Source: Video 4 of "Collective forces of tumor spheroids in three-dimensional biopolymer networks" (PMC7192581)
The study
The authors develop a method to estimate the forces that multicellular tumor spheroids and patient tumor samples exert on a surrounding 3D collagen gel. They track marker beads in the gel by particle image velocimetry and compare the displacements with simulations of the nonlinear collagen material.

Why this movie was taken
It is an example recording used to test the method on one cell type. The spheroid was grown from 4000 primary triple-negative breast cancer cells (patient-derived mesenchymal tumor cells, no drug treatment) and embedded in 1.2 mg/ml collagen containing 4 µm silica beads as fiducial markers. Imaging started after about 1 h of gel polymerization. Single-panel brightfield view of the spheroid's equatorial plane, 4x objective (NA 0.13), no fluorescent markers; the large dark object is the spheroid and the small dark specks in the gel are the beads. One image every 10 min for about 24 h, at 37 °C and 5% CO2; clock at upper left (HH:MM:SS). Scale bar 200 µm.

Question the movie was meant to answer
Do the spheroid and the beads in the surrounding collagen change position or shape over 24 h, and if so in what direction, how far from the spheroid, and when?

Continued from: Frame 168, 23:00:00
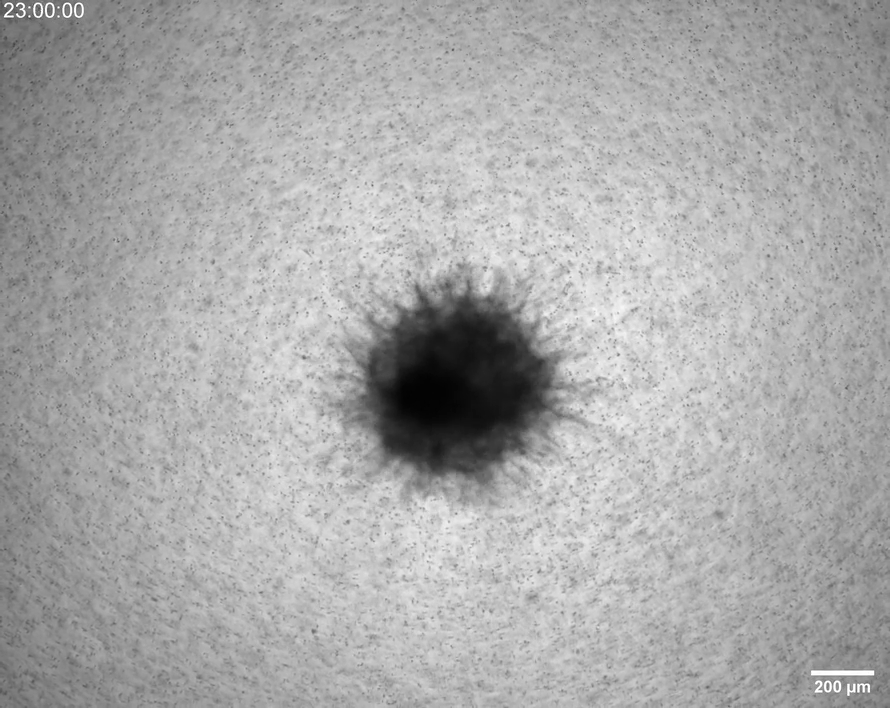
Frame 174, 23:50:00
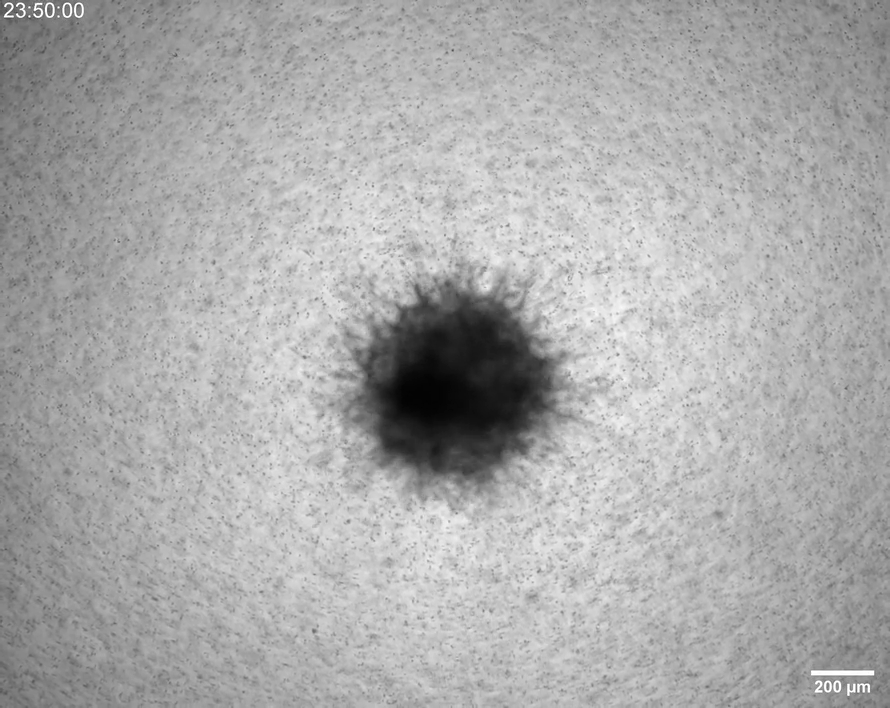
The spheroid holds its contracted, invading state through the last 50 minutes, with change mostly in individual protrusions and cells. The long strand on the lower right flank fades and loses its distinct outer part from about 23:30. Its cells have probably retracted or tilted out of focus, so this collagen track is less settled than my last note implied. Beyond the upper-right fringe a small elongated cell shifts outward by some 40 µm, so escape continues. Fuzzy strands on the left flank and underside fill in slightly, while the body and its dense core stay nearly the same size.

Averaged over many beads, the gel moves inward by just under 2 µm, the slowest pace of the day. It shows no recoil, which a loss of traction should cause, so slow contraction continues and a plateau is near.

Over the whole day, gel nearly 1 mm away has been drawn inward by roughly 140 µm while cells spread outward. This supports sustained collective traction, probably from surface and invading cells, carried far by tensed collagen.

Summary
About 4000 mesenchymal breast cancer cells act as one contractile body in soft collagen. In other work, tumour spheroids use Rho kinase and myosin II to pull collagen into radial alignment far beyond themselves (PMC4773852); here the beads show only the resulting motion. Gel is already moving inward by 00:20, fastest in the first hour, while the spheroid barely shrinks, so outer cells probably haul collagen toward themselves. Traction precedes invasion. Spikes appear around 02:20, cluster on the upper border and right flank by 06:40, and surround the spheroid after about 08:00. From about 05:40 single cells, probably tumour cells, also leave the surface. By 12:40 several sides have shed them, crawling outward at roughly 50–100 µm/h against the inward-moving gel. From about 14:00 the spikes merge into a dense fringe, and by 23:50 the body has loosened from about 415 by 365 µm to nearly 600 µm across. Stiffened, aligned fibres probably carry the pull and guide invaders, but fibres are not resolved.

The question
Yes, both change. Beads on all sides move inward: those starting 0.85–1.05 mm from the centre travel about 120–150 µm by 23:50. By 06:40, gel at 550–650 µm had moved about 50–60 µm and distant gel about 40 µm, a shallow decay. Far motion runs at about 10 µm/h in the first hour, 5 µm/h until 06:40, rises to nearly 8 µm/h between 10:00 and 16:50, then falls through 5 to about 2–4 µm/h. The spheroid stays nearly constant in size until about 09:40, then widens. Direction, reach and timing are answered clearly (00:00, 06:40, 16:50, 23:50). Force is answered only partly: it needs the material model, and beads near the border are obscured late. The authors' stiffness map of this recording, which rests on that model, shows the gel stiffening outward from the spheroid.

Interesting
1. Gel motion slows by about half after 16:50, as the spheroid loosens. A Luminal B spheroid in the same study also slows late while staying compact, so loosening is not required; steady force meeting stiffened collagen is an alternative. The slowing is certain, its cause not. Timed actomyosin inhibition with recoil measurement, plus local gel rheology, could separate these.

2. Single cells escape radially, some to 500 µm beyond the body, pausing and sometimes turning back, without visible gel recoil. I am fairly sure they crawl, less sure that they are all tumour cells. Gel motion is fastest after the first hour while they leave, so tensed fibres may serve as their tracks. Nuclear labelling with fibre imaging, and laser cutting of strands with bead tracking, would test it.

3. The left flank sprouts late, and the densest remnant at 23:50 lies toward the lower left. A more cohesive, less motile or dying subpopulation could explain both, though uneven thickness or focus could too. This link is a guess. Light-sheet imaging with viability, cadherin and vimentin markers, repeated across spheroids, would test it.

